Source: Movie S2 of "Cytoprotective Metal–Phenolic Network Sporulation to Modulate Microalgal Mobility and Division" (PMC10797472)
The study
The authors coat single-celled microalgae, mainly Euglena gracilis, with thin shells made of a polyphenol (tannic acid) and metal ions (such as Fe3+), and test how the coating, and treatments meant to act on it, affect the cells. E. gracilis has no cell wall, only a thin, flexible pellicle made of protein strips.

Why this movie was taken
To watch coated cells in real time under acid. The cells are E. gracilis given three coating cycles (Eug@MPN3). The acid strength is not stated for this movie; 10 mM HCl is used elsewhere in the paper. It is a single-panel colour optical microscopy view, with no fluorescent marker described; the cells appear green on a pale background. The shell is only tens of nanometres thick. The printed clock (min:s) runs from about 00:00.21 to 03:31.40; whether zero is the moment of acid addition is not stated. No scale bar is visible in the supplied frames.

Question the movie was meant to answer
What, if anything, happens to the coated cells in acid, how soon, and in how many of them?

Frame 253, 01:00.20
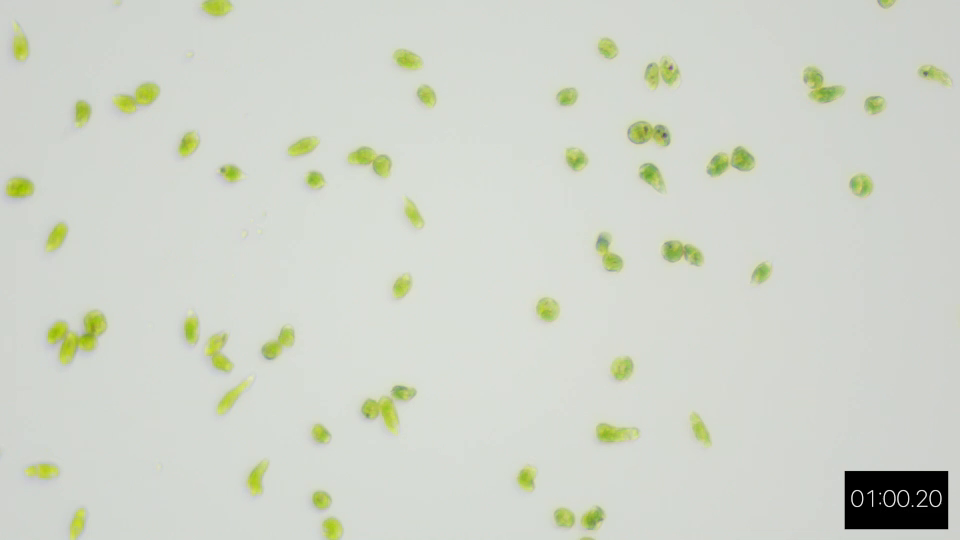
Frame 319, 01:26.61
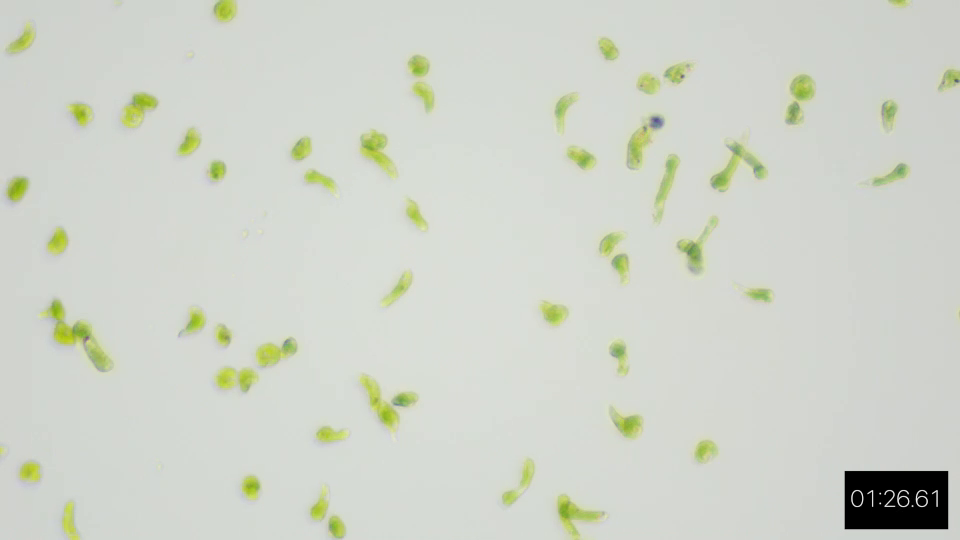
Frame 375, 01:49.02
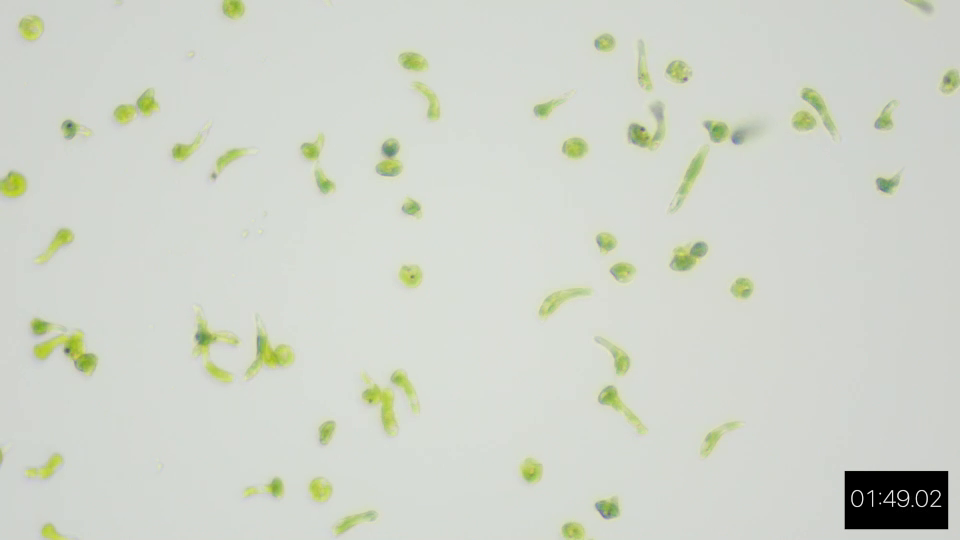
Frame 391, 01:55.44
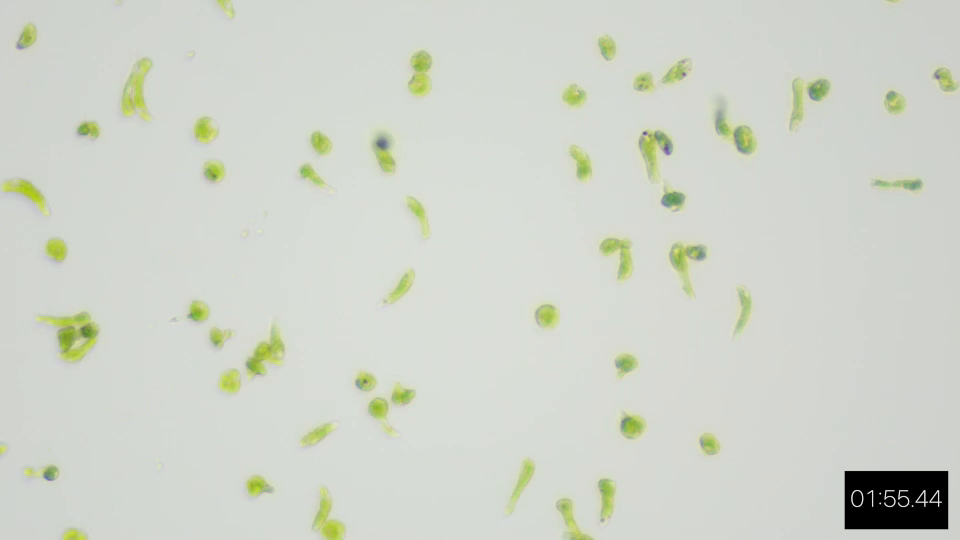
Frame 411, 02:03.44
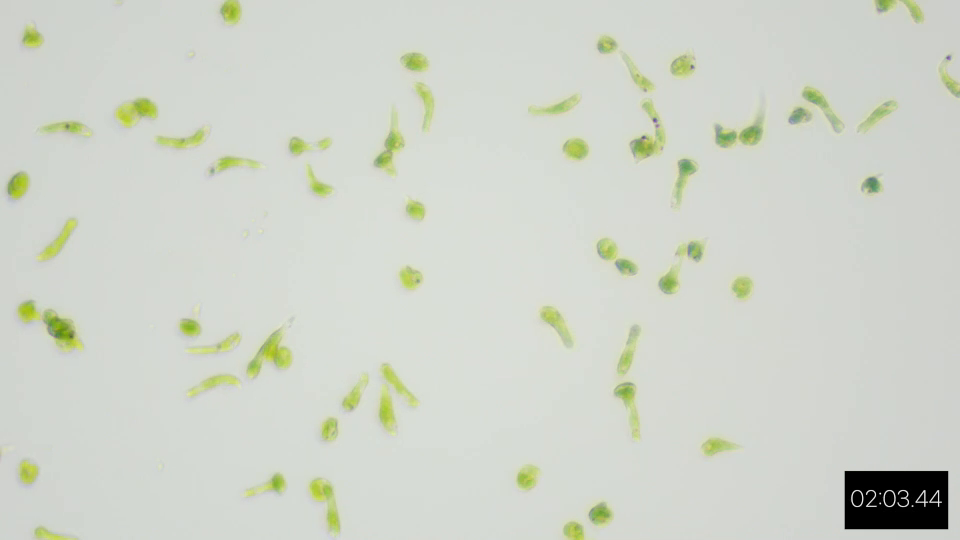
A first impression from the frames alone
A near-regular rhythm of whole-cell shape change sustained for many cycles. The frames show cells passing repeatedly through ball, tadpole, rod and opposite tadpole. The lower isolated cell appears as a ball near 01:27, 01:43, 02:01, 02:17, 02:31, 02:49, 03:07 and 03:25, about 17 s apart on average, while the cell below the speckled pair was noted at about 13 s. Metaboly itself is known in euglenoids; such regular, persistent cycling with individual periods after an acid challenge is not explained by the background. Inference: each cell has its own oscillator, perhaps calcium signalling feeding pellicle motors. Contact-sheet spacing of about 6 s limits the period estimates.

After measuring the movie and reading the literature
Acid-treated Euglena cells squirm with a 15-second rhythm
After acid is added, shell-coated Euglena cells that had been nearly still begin repeating the same ball-to-rod squirm about every 15 seconds, and 12 of the 13 isolated cells that could be followed to the end of the movie kept a measurable rhythm.

What cannot be tested comes first: the paper's movies contain no uncoated cells in acid, no release without acid, no change of lamp and no calcium signal. The rhythm can be measured; its cause cannot.

Euglena has no wall, and its pellicle strips can slide, so the whole cell can squirm: metaboly. Before acid, coated cells are nearly still, with a median length change of 3 px in 23 s and 4 of 27 above 10 px. With the same measurement after acid, the medians are 25 and 26 px, and 20 of 21 and 15 of 15 cells exceed 10 px. Strokes start small, grow until about 100 s and continue to the end.

The first reader's rhythm is real in the cells I could follow. Of 13 isolated cells tracked to the end, 12 have an autocorrelation peak beyond noise with the same short memory; one does not. Of 15 shorter segments, partly the same cells, 11 pass and four fail. In the 13 cells, 108 intervals average 15.1 s with SD 2.0. Ten cells have a CV of 0.04-0.13 and three are irregular. With about 19 samples per cycle, aliasing is not a concern.

'Individual periods' is only weakly supported: cell means run from 13.4 to 16.9 s, but cell identity explains about a fifth of the variance. The reader's 13 s cell is, by position, track 13, whose three intervals are 13.6, 22.4 and 13.6 s with no significant rhythm.

The cells do not beat together, which argues against flow, focus or lamp flicker. They are not cleanly independent either: pairwise phase locking is slightly above a time-shift null (0.459 against 0.410), possibly because of how that null is built. Distance does not matter. A timer inside each cell is an inference.

Crops of three cells show a ball growing a tail, becoming a rod, gathering at the other end and drawing the tail in. That matches published euglenoid movement, believed to follow shocks including chemical ones. The nearest paper opened, PMC10894875, reports periodic deformation in E. gracilis with periods of 8, 18 and 40 s set by light. What remains new is the rhythm after acid release of coated cells and its interval statistics.

The source paper reads the shape change as shell disassembly; the passages, Figs. 1-4 and Fig. S10 show no repeated cycle. Because cells return to balls each cycle, shape at one instant is a poor measure of shell loss (inference). Useful next steps are uncoated cells in the same acid, EDTA release filmed over time, and a lamp-intensity series.

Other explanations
1. Sampling alias or broadly irregular intervals: rejected for most cells. About 19 samples per cycle, CV 0.04-0.13 in 10 of 13; 3 of 13 are irregular. Under 2% for the group.
2. Shared external drive (flow, stage, focus, lamp flicker): would give a common phase; phase order is low (0.145). Under 3%.
3. Weak cell-to-cell coupling: no relation with distance (r = 0.07), but slight excess phase locking. About 10%.
4. Passive shell rupture or recoil: cannot explain 6-10 intervals per cell. Under 3% as cause of the rhythm, though shell loss may permit it.
5. Microscope light: coated cells were nearly still before acid, presumably under the same lamp, and native cells in Movie 1 look like swimming rods. The shell may have held the coated cells, so light could set the tempo once free. About 15% as a contributor.
6. Acid injury: stroke size holds to 211 s, and the paper reports recovered motion after 1 h. About 10% as contributing stress.
7. Release alone: the EDTA-treated cell in Fig. 4e is elongated, compatible but a single still. Not separable from acid shock.

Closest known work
Nearest: PMC10894875 (opened, passages). Same: E. gracilis, repeated spindle-sphere-spindle deformation, period 40, 18 and 8 s at 100, 1000 and 3000 lx. Differs: light-driven, uncoated; no cycle-to-cycle statistics or phase comparison between cells in the passages read. Left as new: the rhythm after acid release of coated cells, its interval statistics in 13 cells, and the lack of a common phase.
PMC6283989 (opened, passages): the cycle as a wave of expansion along the body, believed to answer stimuli including chemical shock; robot work with a Eutreptiella video, no period for the cell found.
PMC3497763 (tried, a check, not in the open collection). The 2019 Nature Physics confinement paper and the 2021 paper 'Flagellum malfunctions trigger metaboly as an escape strategy in Euglena gracilis' were seen only in reference lists, not read, and could hold the same finding.

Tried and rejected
Against the reading: cell 41 shows no significant rhythm; cells 29, 32 and 41 are irregular; 4 of 15 shorter segments fail, including track 13, and some intervals reach 20-25 s; 4 of 27 cells changed by more than 10 px before acid, cause not checked; phase locking slightly exceeds the shift null. My first before/after comparison used two thresholds; repeated with one rule, it holds. My first statement that phase order was at chance used a simple formula; against the shift null it is slightly below the range. Length minima time the cycle poorly because the ball phase is flat, so peaks were used; the peak finder cannot return intervals under about 6.4 s, in data or surrogates. Early synchrony (phase order 0.51 at 40-55 s) may be a filter edge effect. Cell 40 shortens from 17.6 to 12.8 s, but there is no general trend. Search for the flagellum-malfunction paper was refused, limit reached.

